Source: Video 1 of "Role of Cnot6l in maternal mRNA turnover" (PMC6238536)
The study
The authors delete most of the mouse gene Cnot6l with TALENs. The gene encodes a deadenylase of the CCR4-NOT complex, which shortens mRNA poly(A) tails. They study what its loss does in oocytes, eggs and early embryos.

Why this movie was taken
It is a representative recording from the in vitro comparison of preimplantation development. Eggs from Cnot6l-/- and littermate Cnot6l+/- females were fertilized with wild-type C57BL/6J sperm for 5 h. Zygotes with two pronuclei were then selected and cultured side by side in KSOM medium at 37°C, 5% CO2, in a PrimoVision time-lapse system. The view is greyscale transmitted light, with no fluorescent marker. Sixteen labelled wells (E1-E16) form a 4 x 4 grid, with one embryo per occupied well. E1-E6 hold embryos from Cnot6l-/- eggs, E7 is empty as a separator, and E8-E16 hold embryos from Cnot6l+/- eggs. Images were acquired every 15 min, with t = 0 at the start of recording. No clock or scale bar is visible in the frames checked.

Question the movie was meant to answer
How does each embryo develop over time in culture, and does this depend on the genotype of the mother's egg?

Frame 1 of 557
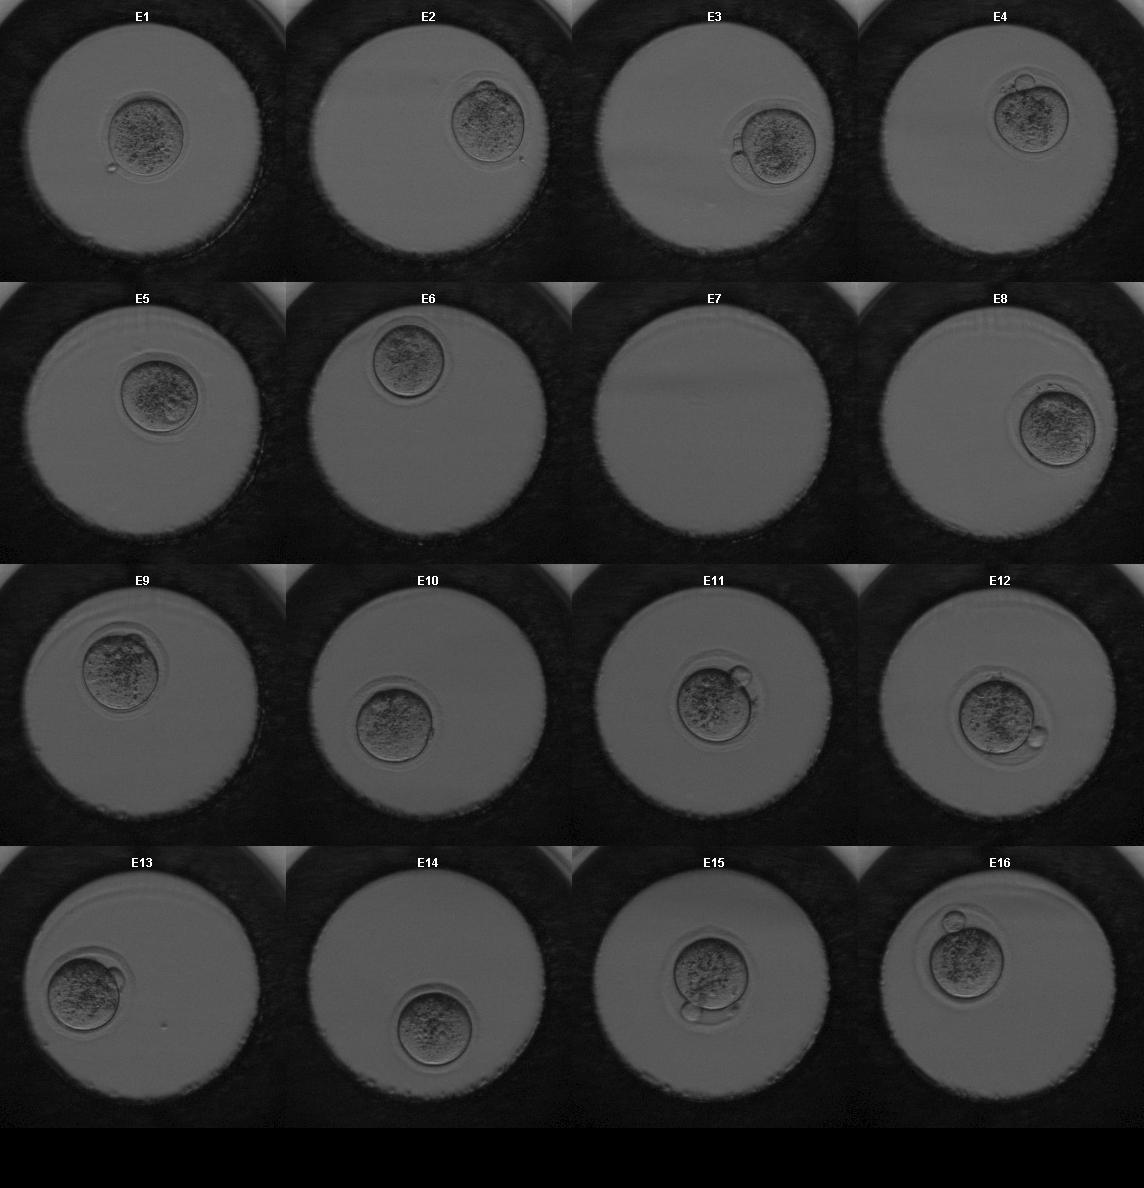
Each occupied well holds a mouse zygote, one large cell inside a zona pellucida, running almost entirely on RNAs and proteins stored in the egg. Its transcriptionally silent genome begins a minor wave of transcription late in the one-cell stage, and the major wave comes at the two-cell stage. Over the same period maternal mRNAs are cleared, largely after CCR4-NOT shortens their poly(A) tails. CNOT6L is one of the complex's deadenylases, so eggs lacking it may start development with transcripts that should already have been removed. Because the sperm are wild type, every embryo inherits a working paternal allele. Any early difference between E1-E6 and E8-E16 should therefore mainly reflect what the mother supplied, until zygotic Cnot6l is expressed.

All 15 embryos are now uncleaved, each a single rounded cell with granular cytoplasm. Small polar bodies sit between cell and zona in several, clearly in E4, E11, E12, E15 and E16, the by-products of the egg's meiotic divisions. Pronuclei are hard to make out here, so their presence rests on the selection before culture. The zygotes are probably in the long first interphase, replicating DNA before mitosis. Neither maternal genotype shows an obvious defect yet; the test is whether cleavage, compaction and blastocyst formation diverge in timing or success.

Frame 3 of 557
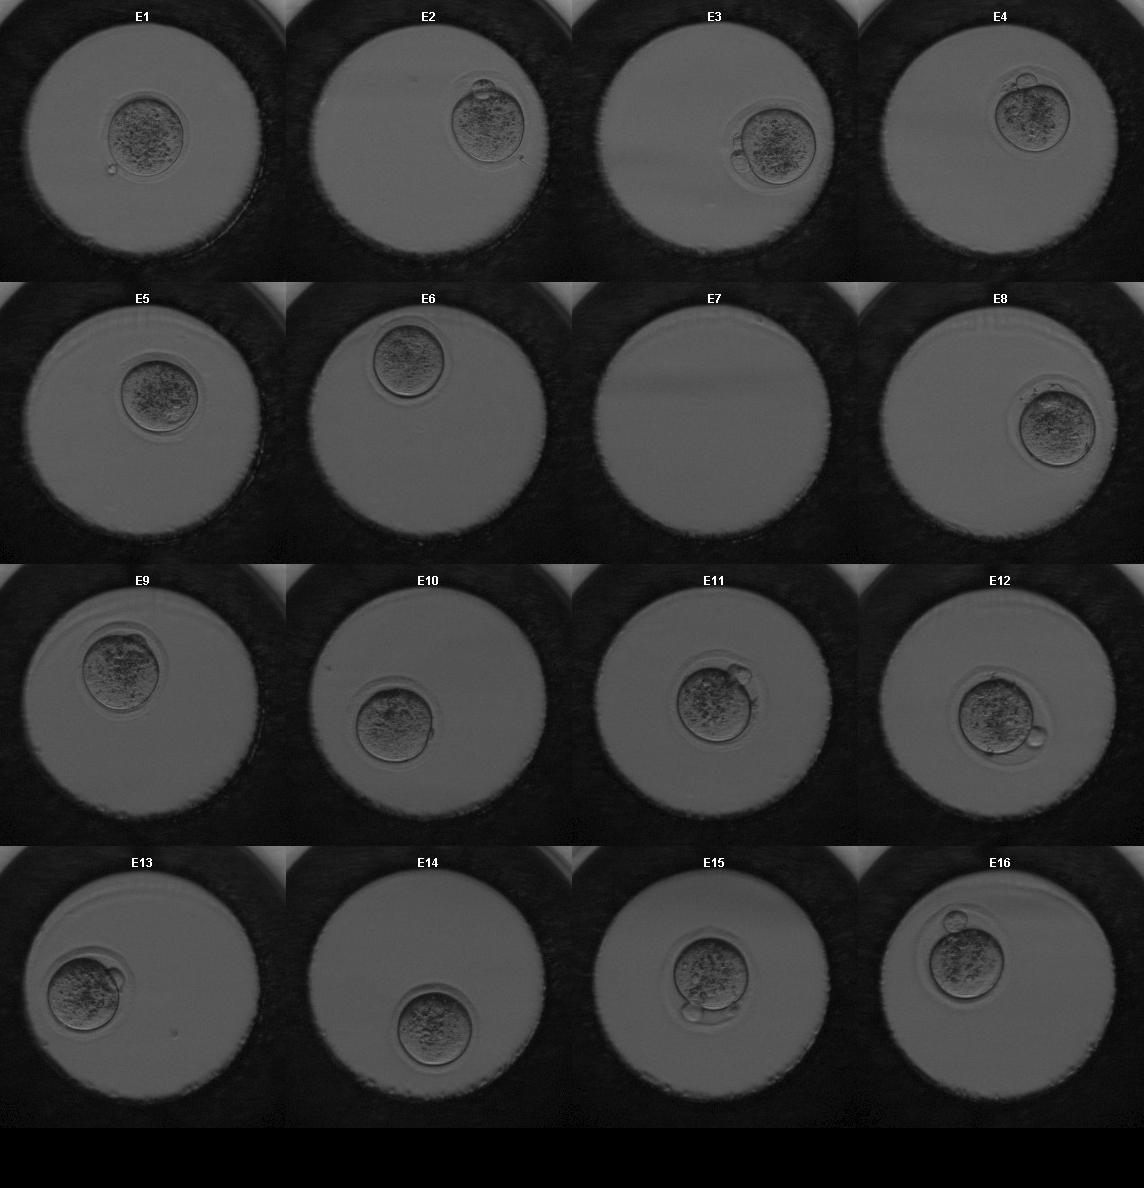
All 15 zygotes stay in the one-cell stage over these 30 minutes. None elongates, furrows or cleaves, and each keeps a smooth, rounded outline inside its zona. This fits an interphase that lasts many hours in mouse zygotes, during which the parental genomes replicate in separate pronuclei before the first mitosis. Half an hour is only a small part of that, so the lack of change says nothing yet about maternal CNOT6L: any leftover transcripts in E1-E6 could be present without altering the cell's shape.

The granular cytoplasm shifts slightly in texture in both groups, probably from organelles moving on the cytoskeleton, though small focus differences could look the same. In E2, the small body capping the zygote is now more distinct, probably a polar body coming into clearer view rather than a new extrusion, since a bulge was already there at the start.

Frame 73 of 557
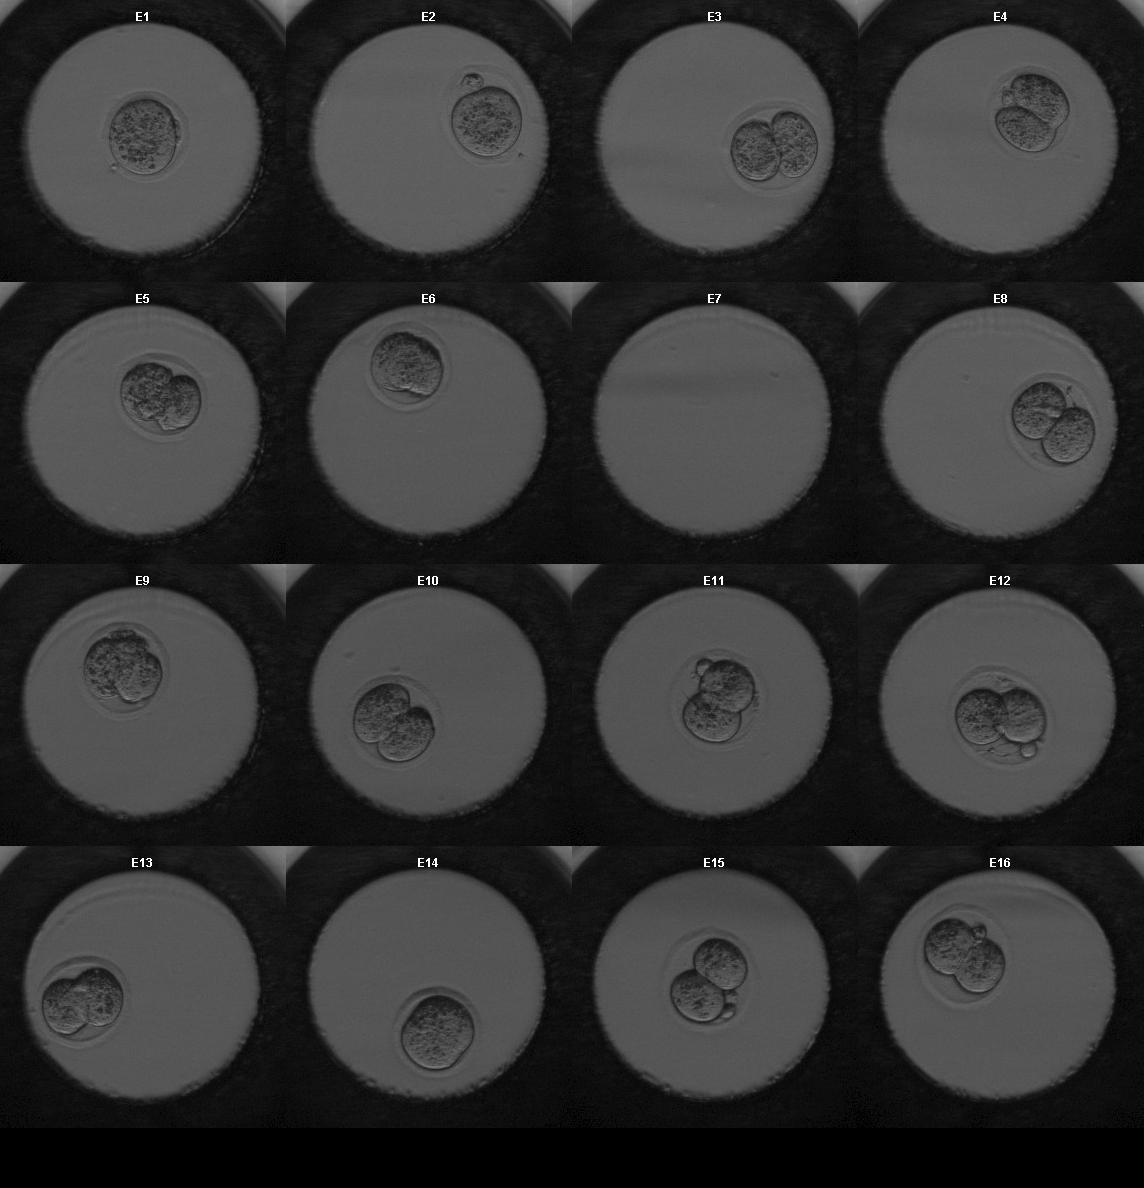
Most zygotes have now completed the first mitosis and are two-cell embryos, each partitioning the egg's cytoplasm between two smaller blastomeres without growth. The one-cell stage persists beyond 12 h of recording. E16 cleaves first, at about 14.5 h; at 15 h E15 is furrowing and E11 is elongated with a shallow constriction, consistent with an actomyosin ring closing between the separating chromosome sets. E9 and E13 follow at about 16 h, E12 at 17 h, and E8 and E10 by 18 h. Polar bodies now lie in or near the cleft in E15 and E16.

Among embryos from Cnot6l-/- eggs, E5 divides at about 16 h, E6 at 17 h and E3 and E4 just before 18 h, while E1 and E2 remain single-celled. E6 shows two clear lobes between 17 and 17.5 h, then overlaps and ruffles, so its flattened outline follows division rather than preceding it. E14 is the only undivided embryo from a Cnot6l+/- egg. The divided embryos of the two groups overlap in timing, so only E1 and E2 hint at slowed mitotic entry; fertilization timing or egg quality could also explain them.

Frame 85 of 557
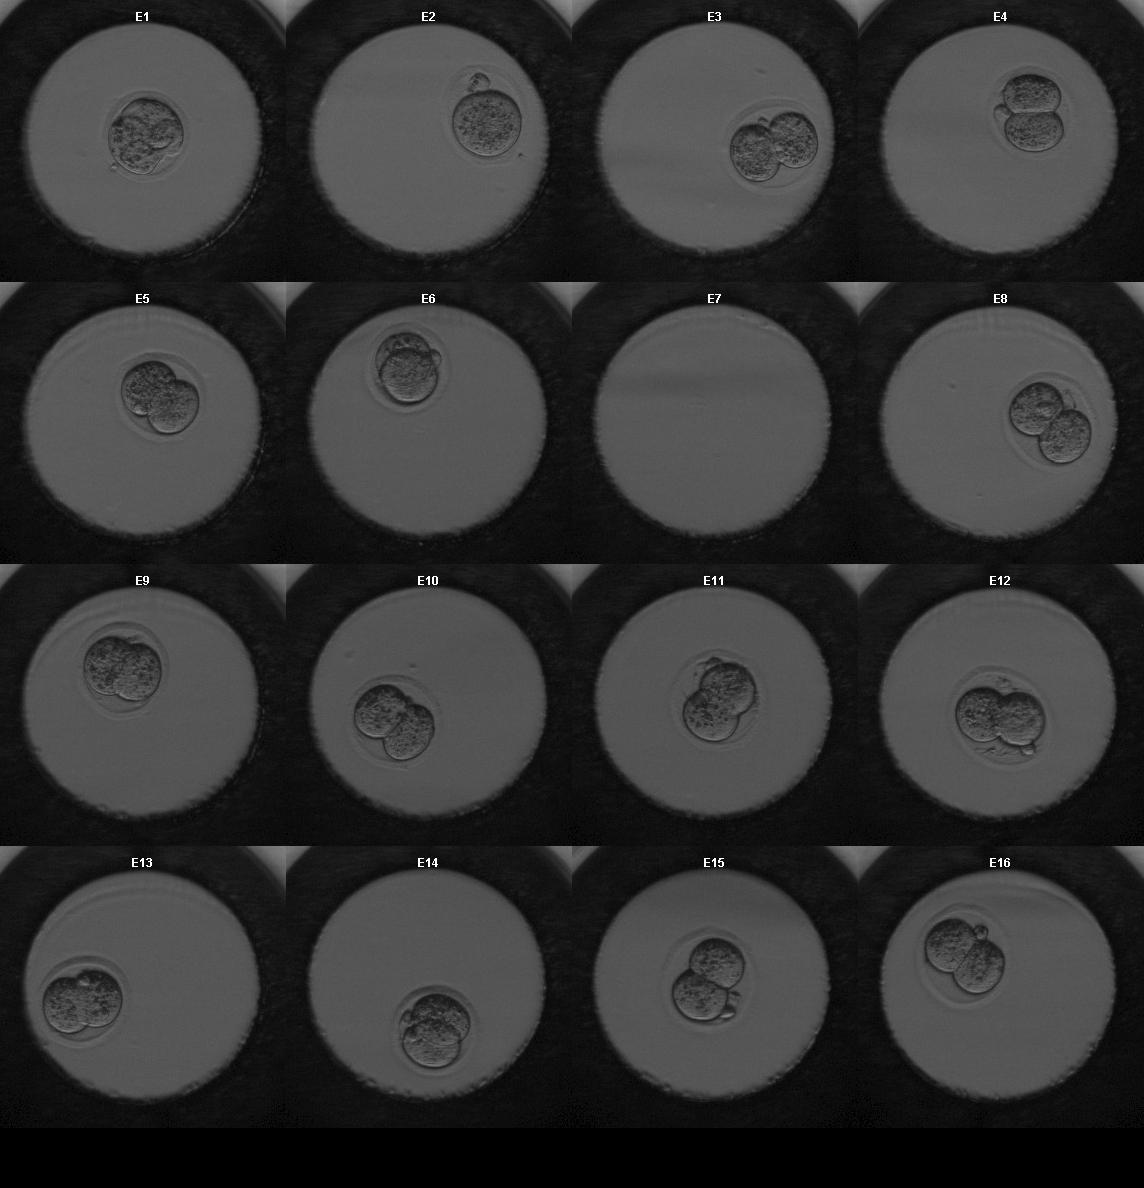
The last zygotes are completing the first mitosis, so by 21 h 14 of the 15 embryos have divided, and most have entered the two-cell stage. E14 cleaves at about 18.3 h, completing the Cnot6l+/- group, and E1 follows at roughly 20.3 h. E6, which divided about an hour before this interval, ruffles over its surface until about 19.5 h and then settles into two smooth, overlapping blastomeres. Only E2 remains a single, smooth, round cell, either delayed or arrested.

In embryos that had already cleaved, no blastomere divides again. E3, E9, E10 and E14 pass through the same ruffled phase as E6, each smoothing within about 1-2 h, so it occurs in both groups and probably reflects the cortex relaxing after cytokinesis rather than damage. The daughters in E5 become better defined. The major wave of genome activation is expected during this two-cell period but is invisible here.

Late division of E1 and E2 still fits a maternal CNOT6L effect, but E3-E6 divided by 18 h, so any delay is not uniform.

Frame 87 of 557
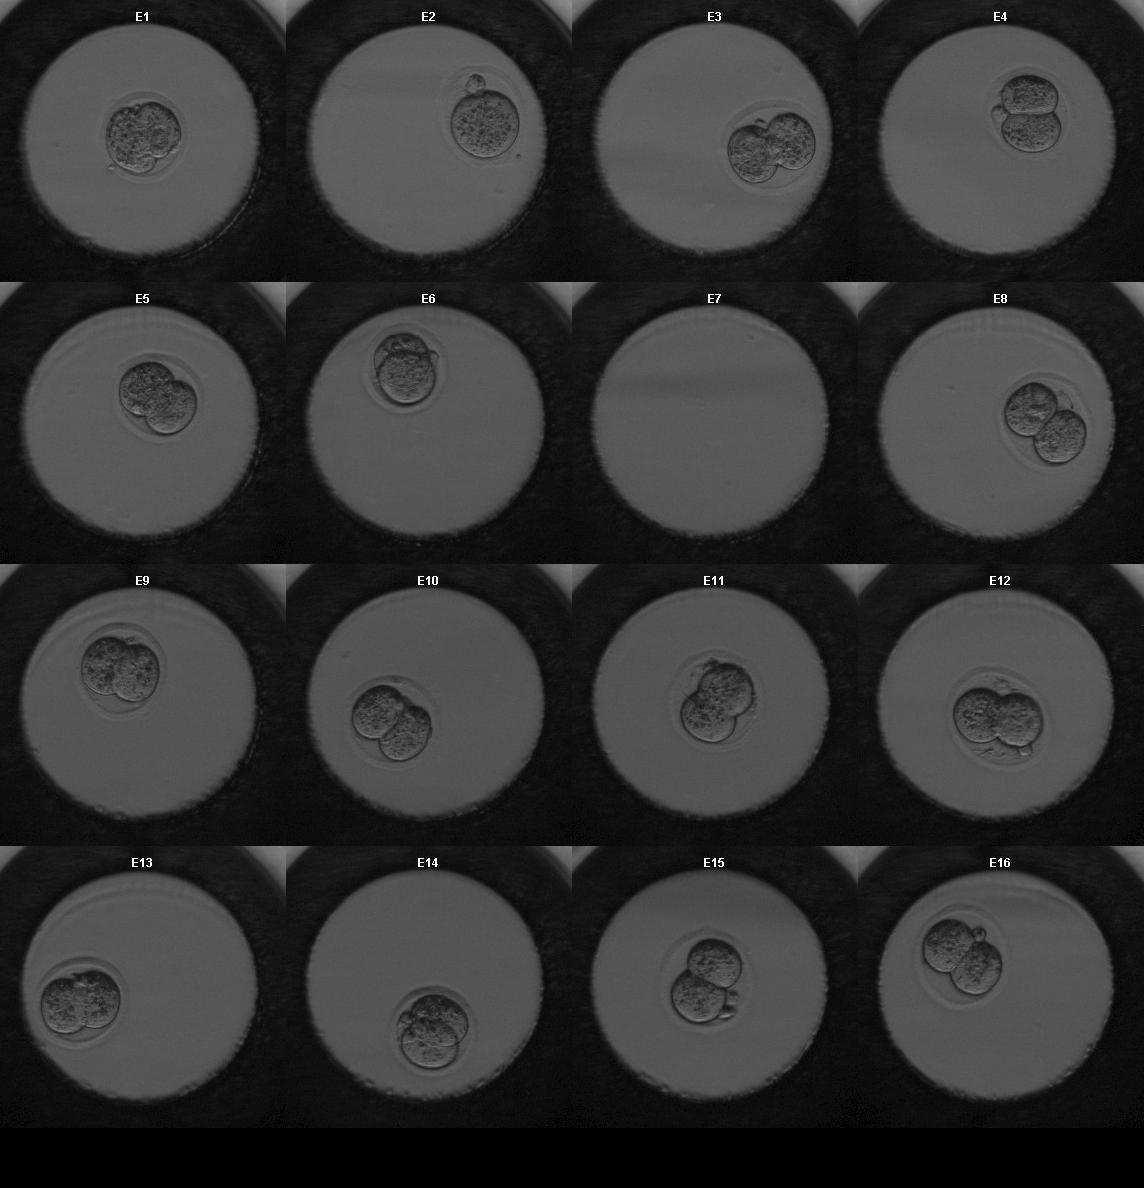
The embryos are mostly holding in two-cell interphase, and only E1, the most recent to divide, visibly changes shape. Its outline shifts over the 30 minutes from one large cell overlapped by a smaller lobe to several rounded lobes, including small ones along its lower and right sides. This could be cortical blebbing after cytokinesis, which should smooth out as it did in E9. It could also be overlapping blastomeres rotating in the zona, or an uneven or fragmenting cleavage, so counting E1 as a normal two-cell embryo is provisional.

E2 stays a smooth, round single cell with no furrow at about 21.5 h, more than 3 h after E14, the last Cnot6l+/- embryo, cleaved. Its intact outline argues against degeneration, but delay and arrest still look the same. No blastomere elsewhere begins a second division, as expected for the long two-cell stage in mouse. The two latest embryos both come from Cnot6l-/- eggs, which is suggestive but too few to assign to lost CNOT6L.

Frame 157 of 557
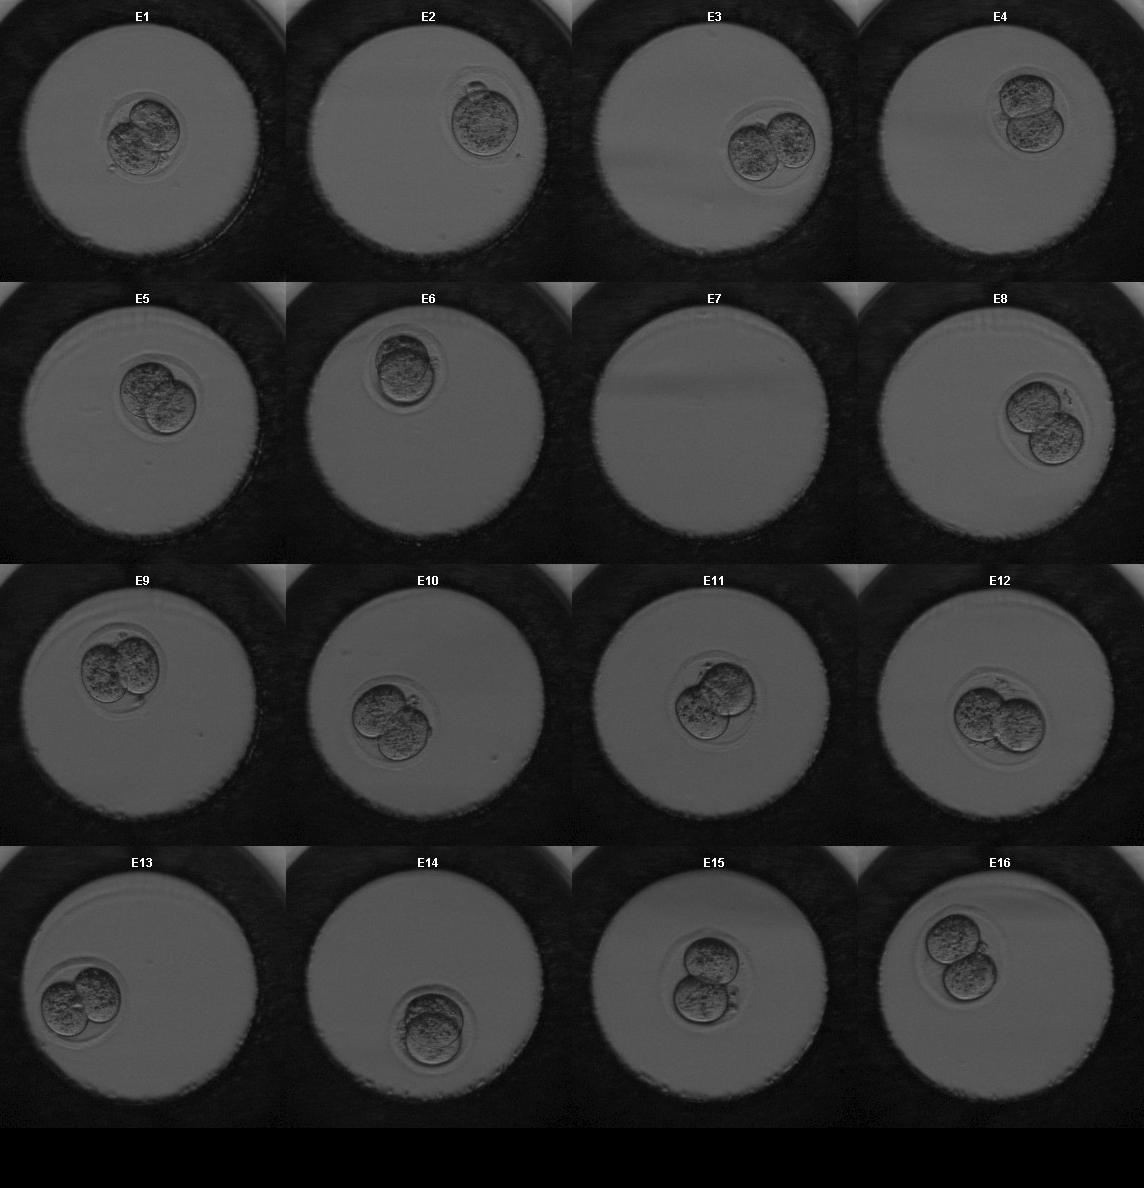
The embryos spend this interval, about 21.5 to 39 h, in the two-cell stage, and no blastomere in either group divides again. E15 and E16 have now held two cells for about 24 h, at the long end of what is usual for mouse. This stage combines a long G2 with major genome activation, when embryonic transcripts must replace cleared maternal ones. Neither process is visible here, so the embryos could be approaching second mitosis or running slowly, but maternal genotype has not yet separated the groups at this step.

E1 draws into one ragged, rounded mass between about 22 and 25.5 h, with the cleft between its cells lost from view, then separates again into two lobes by about 28 h and now has two fairly smooth blastomeres. That favours an unusually strong, long version of the post-cleavage ruffling over lasting fragmentation. A furrow that regressed and re-formed would look similar. E2 remains one intact cell about 21 h after E14 cleaved, making arrest much more likely than delay, though one embryo cannot establish a maternal CNOT6L effect. The blastomeres of E13 and E16 shift within their zonae, while polar bodies in E15 and E16 look smaller, probably degenerating or turning.

